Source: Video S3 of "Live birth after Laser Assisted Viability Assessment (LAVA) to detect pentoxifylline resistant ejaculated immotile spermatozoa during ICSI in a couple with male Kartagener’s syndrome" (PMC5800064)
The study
A clinical case report of a couple with long-standing infertility in which the man has Kartagener's syndrome, a form of primary ciliary dyskinesia, with immotile sperm. During ICSI (injection of one sperm into each egg), sperm judged likely viable by their reaction to a laser shot on the tail were used.

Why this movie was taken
To follow the couple's fertilized eggs in extended culture. After a fertilization check about 17 h after ICSI, they were put in a 16-microwell group culture dish on a Primo Vision time-lapse microscope inside an incubator. Images were set for every 7 min for 5 days, up to embryo day 6; the video was rendered at double speed. The frames show a 4 by 4 grid of well views labelled E1 to E16. Images are grey, with no fluorescent marker described. Embryos chosen for transfer were taken on day 5; which wells they came from is not stated. No clock or scale bar is visible in the frames supplied.

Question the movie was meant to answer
How does each fertilized egg change over the culture period, and do the wells differ?

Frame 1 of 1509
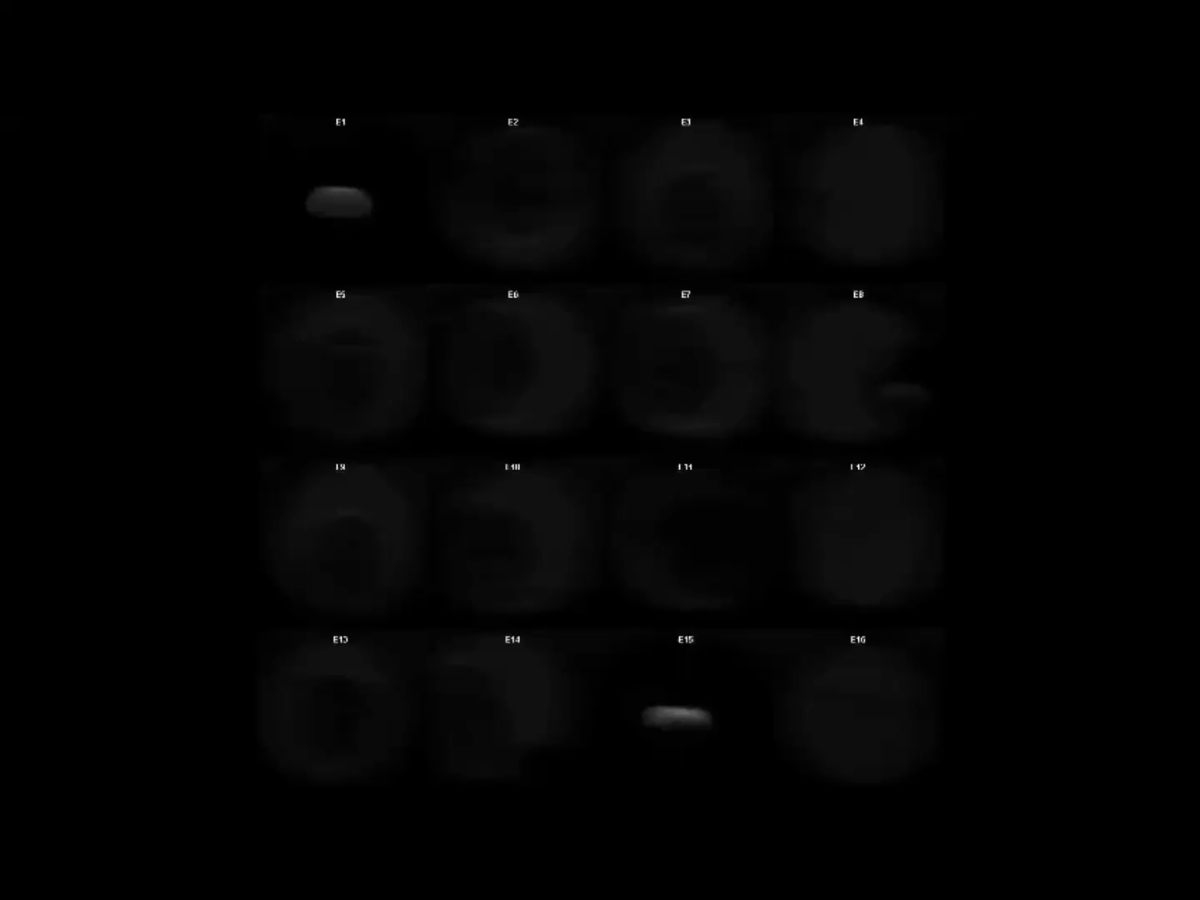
Each occupied well should hold a human zygote: one large cell inside a glycoprotein shell, the zona pellucida, living on RNAs, proteins and mitochondria stored by the egg. In ICSI the injected sperm needs no swimming; it supplies a genome, the PLC-zeta factor that triggers the egg's calcium oscillations, and centrioles that help organise the first spindle. In Kartagener's syndrome the motor machinery of the tail axoneme fails, which need not impair these other contributions. From other work, zygotes normally break down their pronuclei roughly a day after injection, cleave without growing, switch on their own genome around the four- to eight-cell stage, compact near day 4, then pump fluid to form a blastocoel by days 5 to 6. The movie tests how far each embryo follows that course.

Culture is beginning after the 17 h fertilization check, so the embryos are probably at the pronuclear stage. Single rounded dark bodies in several wells, clearest in E3, E6, E7 and E9, fit undivided zygotes, while E4, E12 and E16 show no distinct body and may be empty. The frame is too dim and coarse to resolve pronuclei, zona or cell boundaries, so neither stage nor viability can be judged yet; E1 and E15 are unreadable.

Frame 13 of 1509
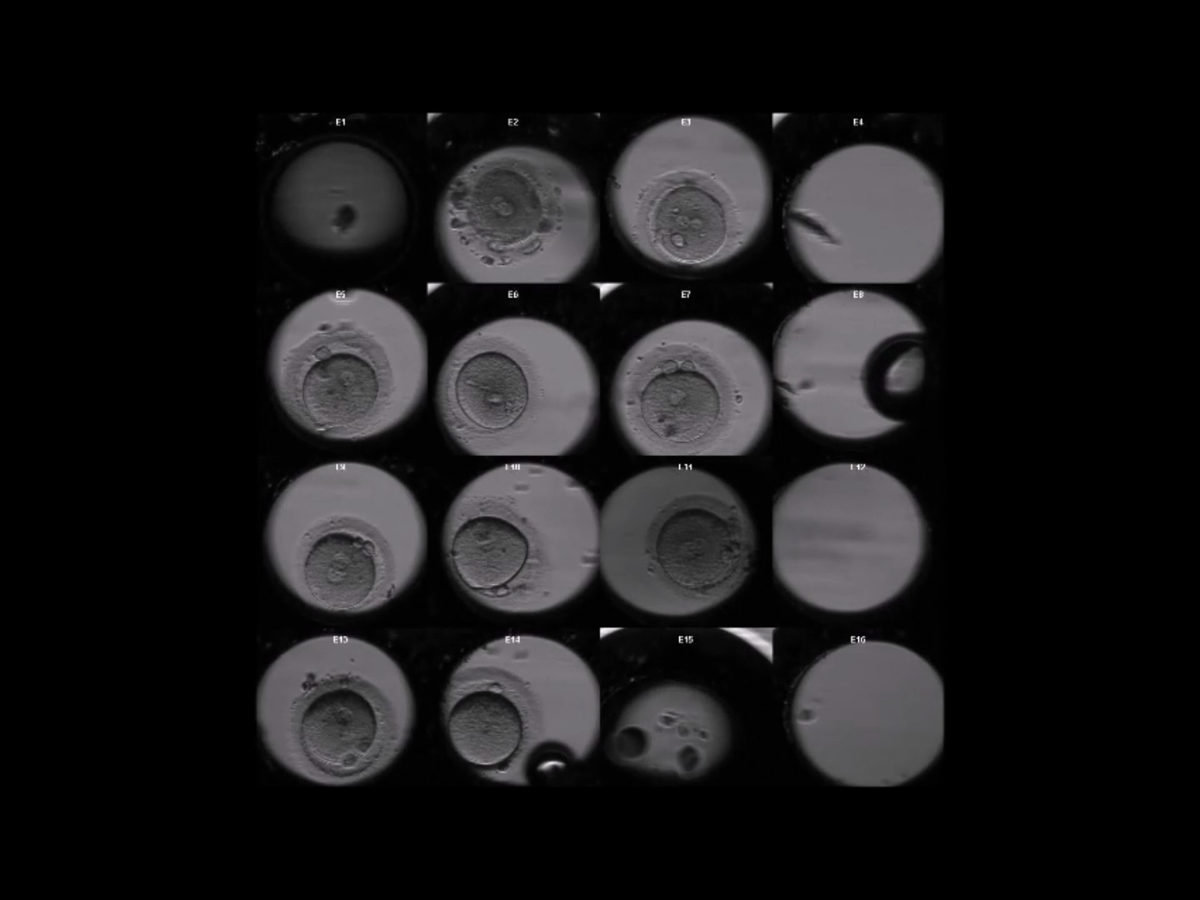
Most zygotes are holding at the pronuclear stage: the egg has completed meiosis and the parental genomes sit in separate nuclei before the first mitosis. Ten wells (E2, E3, E5-E7, E9-E11, E13, E14) each hold one undivided cell within a zona. Paired round bodies near the centre of E2, E3 and E9 fit apposed pronuclei. E5 and E7 show one clear round body each, with the second perhaps out of focus. In other human zygotes, microtubules from the sperm centrosome draw the pronuclei together, so this pairing suggests the immotile sperm's centrioles can still work. E7 and E9 each have two small bodies beneath the zona, probably the polar bodies left by the two meiotic divisions.

The zygotes already differ: E3 carries extra vacuole-like inclusions and E7 a dark cytoplasmic patch. E6, E10 and E14 show no clear pronuclei, perhaps only because of the focal plane, so their stage is uncertain. No zygote divides or clearly loses its pronuclei once the cells are resolved. E1, E8 and E15, like E4, E12 and E16, show no zygote, only debris or bubbles.

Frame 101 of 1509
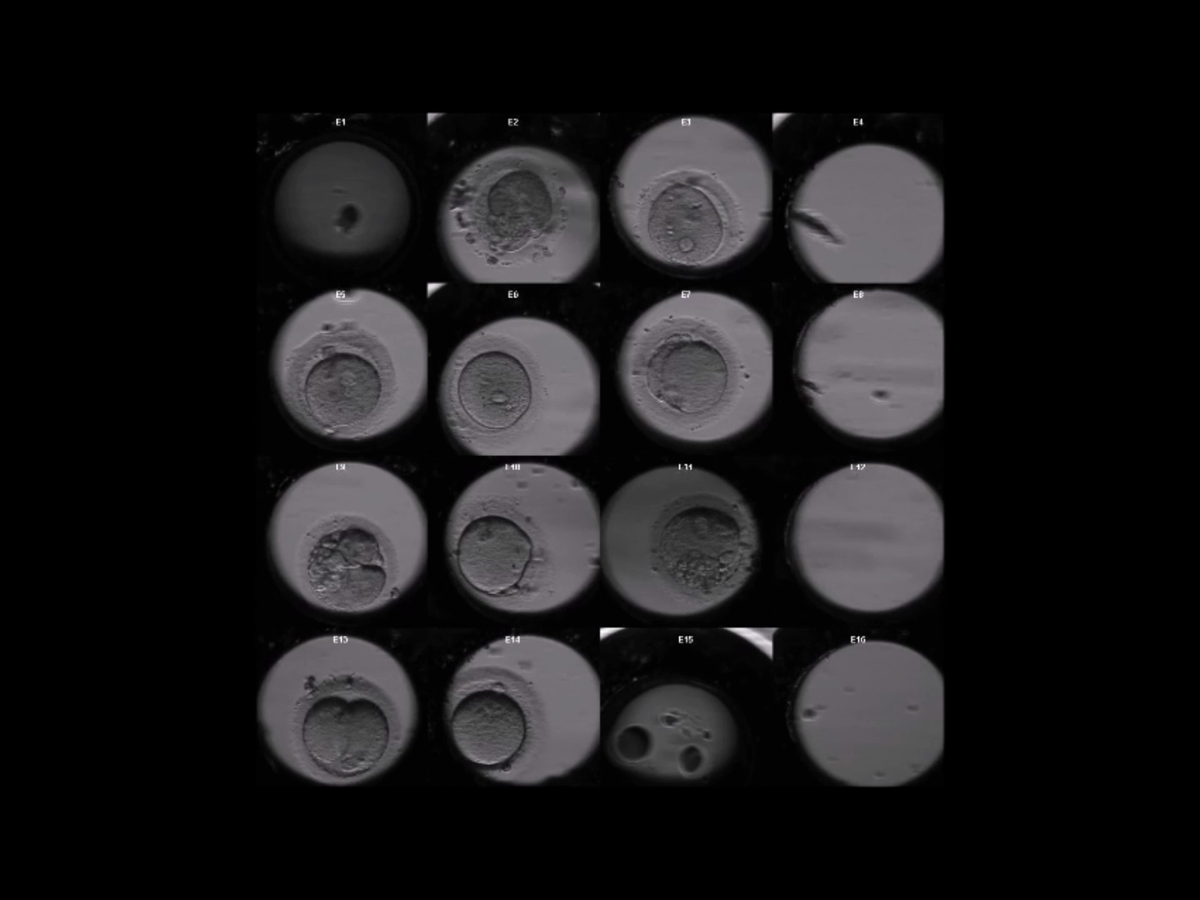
The first mitosis is under way, but embryos differ in when they enter it and how cleanly they divide. E2 and E11 lose their visible pronuclei by about frame 40, then E9 by frame 50, with E13 and E7 in the 70s. This fits nuclear envelope breakdown freeing both chromosome sets for the spindle. E2 is first to furrow, around frame 67: a curved border sets off one smooth cell, while the rest breaks into fragments and the border then blurs. E9 splits across a ragged middle by frame 79, and a third rounded profile soon emerges among many fragments. E11 sheds clustered cytoplasm from one side without a lasting furrow. In human embryos, fragments can arise when the cortex blebs during mitosis, often with spindle or chromosome errors; the cause here is unknown.

E13 forms a furrow between two similar halves, the most orderly cleavage so far. It suggests a working bipolar spindle and actomyosin ring, though not normal chromosomes. E7 has lost its pronuclei and is pulling away from one side of its zona, perhaps starting to cleave.

E3 also pulls away from its zona, but while pronuclei are still visible, so its cortex is contracting before mitosis. E5 keeps a visible pronucleus, and E6, E10 and E14 also remain undivided, through delay or arrest.

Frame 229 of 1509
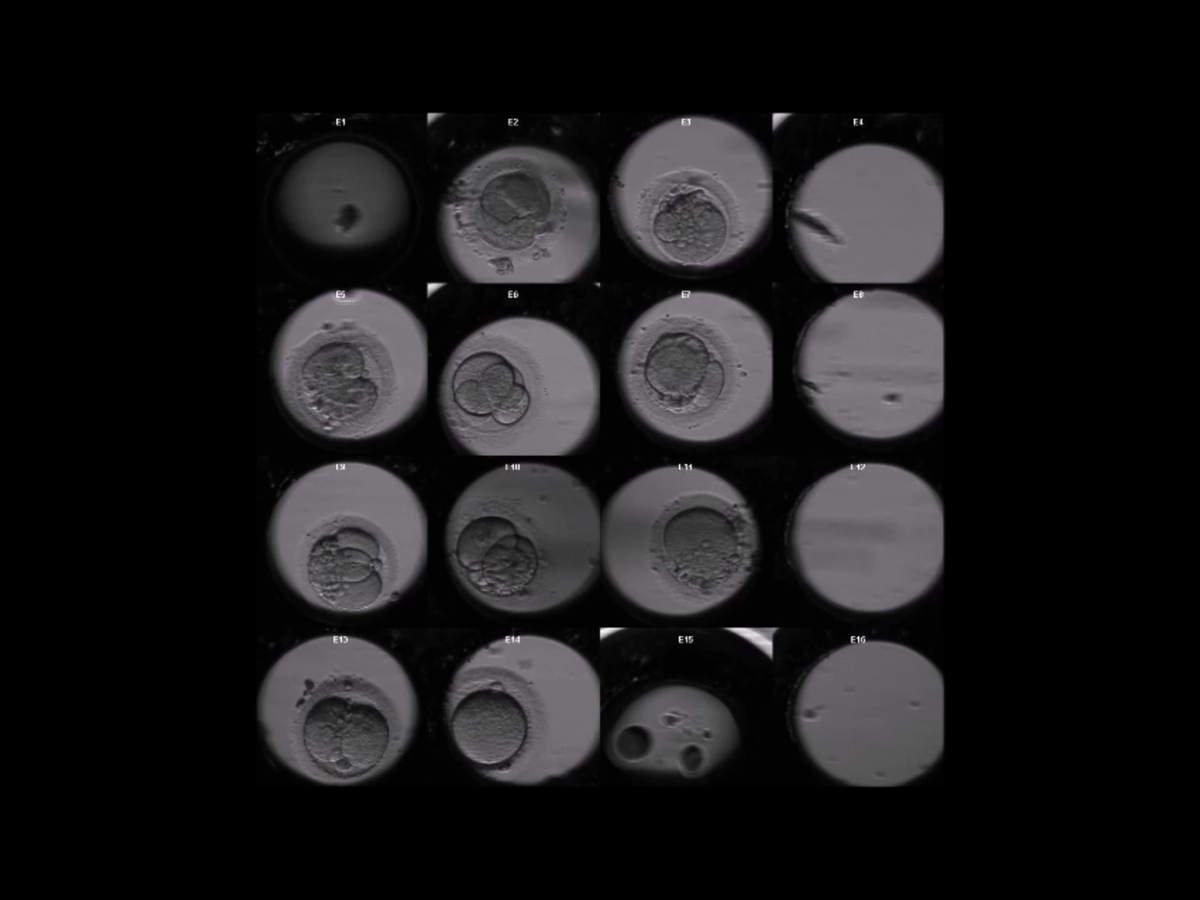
The late zygotes E3, E5, E6 and E10 were delayed rather than arrested: all now attempt their first division, mostly unevenly. E6 passes from one cell through a fleeting two-lobed shape to at least three unequal cells within about six frames, roughly half an hour, then holds. No stable two-cell stage appears, so it probably cleaved directly. Multipolar spindles can cause this in human zygotes, although in one live-imaging study only one of five multipolar divisions ended that way (PMC11199590).

E3 sheds small fragments as its cortex deforms, yet a round nucleus with a nucleolus is in view again from about frame 121 and vanishes only near frame 180. Some three hours later the cell breaks into many lobes. In other human zygotes, two cells form about 3 h after pronuclear breakdown (PMC6955590), so the lobing is probably E3's first real mitosis, with disordered cytokinesis, and the earlier deformation was blebbing.

E7 completes its unequal cleavage, leaving a large granular cell beside a small, clear one. E10 blebs from one side, then furrows into larger cells among fragments; E5 contracts, then divides with fragments. E9's third cell becomes distinct, and E2's border between smooth and fragmented parts sharpens again. E11 keeps one large mass in which a round nucleus is visible and then lost, so its nucleus re-formed without lasting cytokinesis. E13 stays at two cells with fragments in its cleft. Only E14 remains undivided and probably arrested.

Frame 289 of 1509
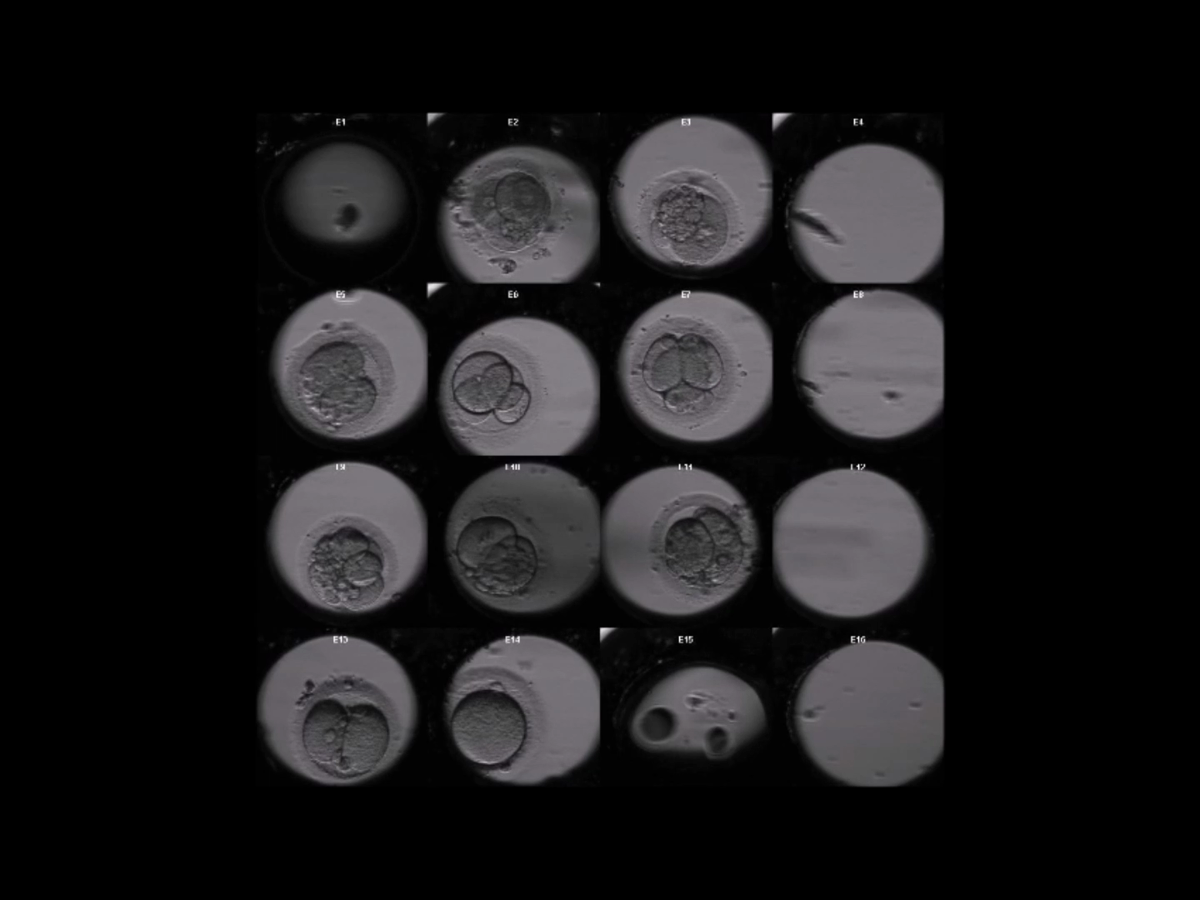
A second wave of divisions begins, and four embryos enter it close together. In E7 the large granular cell rounds up, its cortex becomes uneven, and a furrow splits it into two similar cells above a smaller granular one. This looks like the larger blastomere dividing again before its sister. If the earlier small, clear body had no nucleus, this could instead be the first true division.

E11 contracts, becomes lobed, then cleaves into two cells with fragments between and below them. A nucleus had re-formed and disappeared again in its single mass, so it probably failed an earlier cytokinesis and tried again, which would risk abnormal ploidy. E2 distorts and resolves into three smooth-edged cells, a large round one in front, one behind and one below, with fragments between them. E9 also distorts, and its smooth side then shows at least three rounded cells beside a persistent patch of fragments. Both are therefore still cleaving despite the cytoplasm they have shed. E3 stays heavily fragmented.

E13's two cells remain undivided, with small round bodies in one: nuclei, vacuoles or overlying fragments. E5, E6 and E10 mostly hold, and E14 is still one cell, supporting arrest.

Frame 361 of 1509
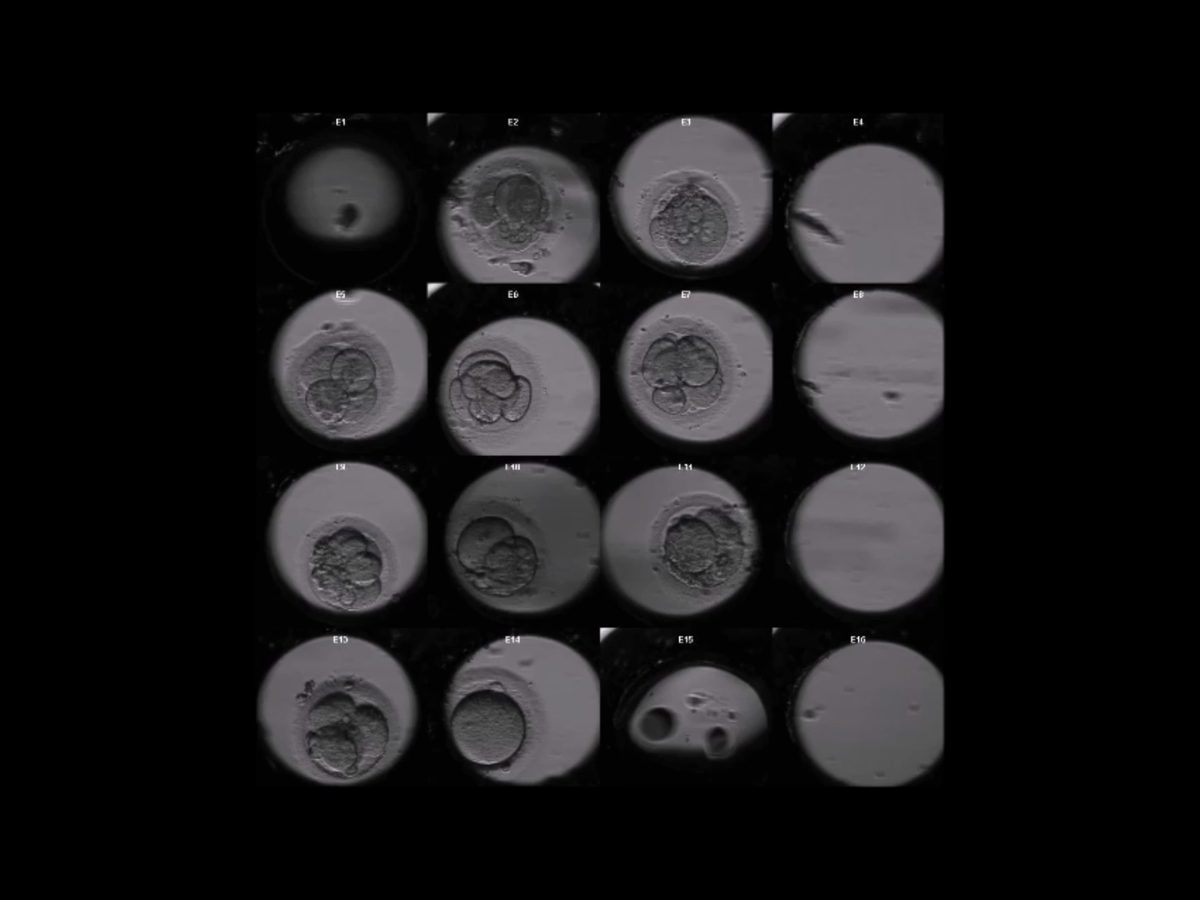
The second cleavage wave now reaches most of the living embryos, partitioning the egg's cytoplasm into smaller cells without growth. E7 leads: soon after its larger blastomere divided, the lower cell splits too, giving four cells of unequal size. That favours the lower cell being a true nucleated blastomere and weakens my idea that the earlier small, clear body lacked a nucleus. The short lag suggests fairly synchronous sister cell cycles.

E13's cells distort and then divide into at least three, with any fourth probably hidden. E5 resolves into about four rounded cells, so its rough first cleavage did not stop the cycle. E6 holds, draws together abruptly, then reappears as at least five irregular cells, consistent with several dividing almost at once; after its probable direct cleavage, their chromosome content is doubtful.

E10's lower region becomes more clearly cellular. E2 keeps its large front cell with a second behind and a third below, E3's lobes rearrange without clean blastomeres, and E9 and E11 change little. E14 stays undivided, further supporting arrest.

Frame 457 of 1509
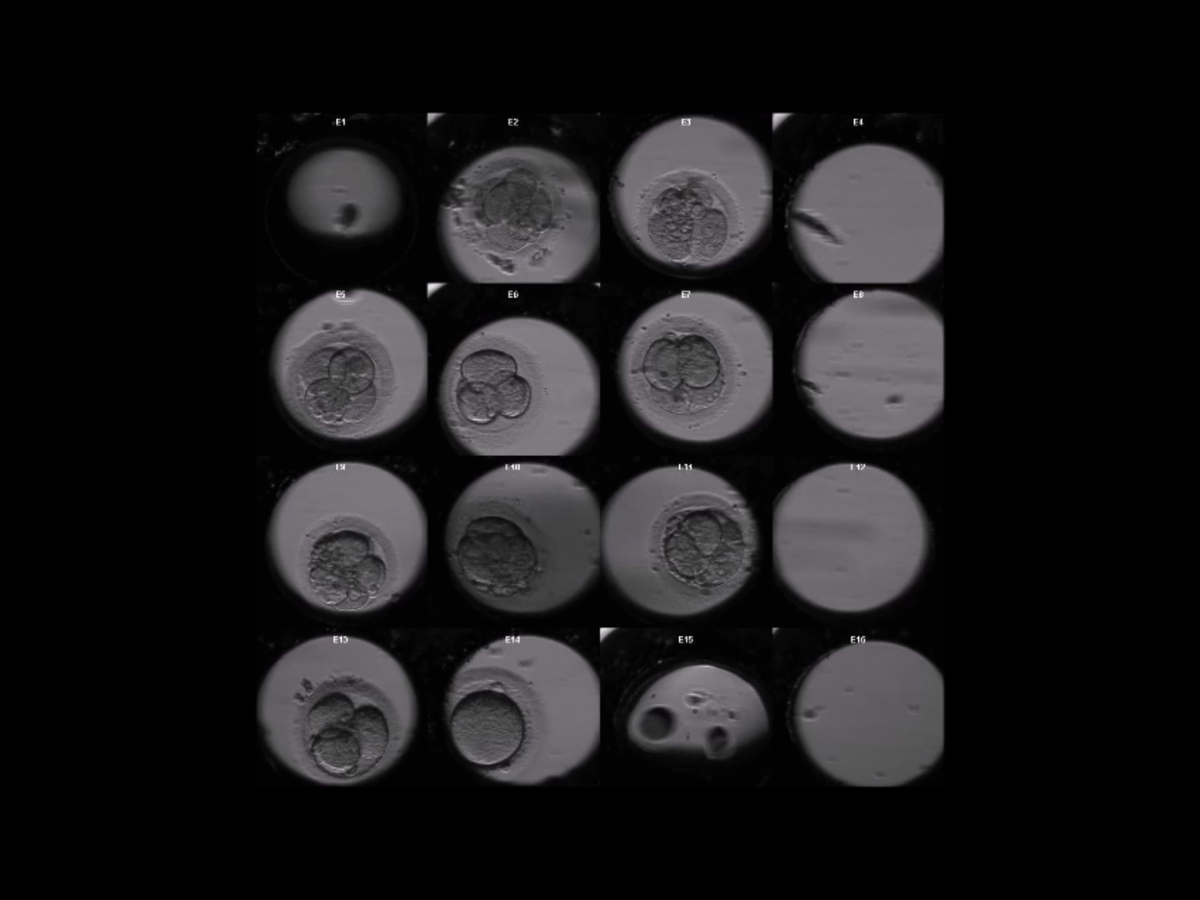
E2 now opens a third cleavage round while the second still reaches slower embryos. E2's large front cell splits near frame 418 into two smooth cells side by side, and new borders then appear behind them, leaving it with the most distinct blastomeres despite its fragments. E11 divides most clearly: its large blastomere elongates, pinches at the middle and resolves into two similar cells, as expected from an aligned spindle and an actomyosin ring. Its earlier failure therefore did not abolish the division machinery, though ploidy remains doubtful.

E3 finally separates a large, smooth-edged cell from its fragments, so it retains more cleavage capacity than its lobes suggested. E10 loses its distinct blastomere borders and becomes crumpled, probably through disordered division or fragmentation.

E6's irregular profiles first round into about four smooth cells, so at least some of its division was completed. The smallest then shrinks from view beneath its neighbour, leaving three large round cells; it probably slid behind, though fusion or resorption is possible. E7's lower cells flatten and their boundary comes and goes, so its four-cell count is less secure. E9's cells shift and round up beside its fragments, E5 and E13 rest between divisions, and E14 remains undivided.

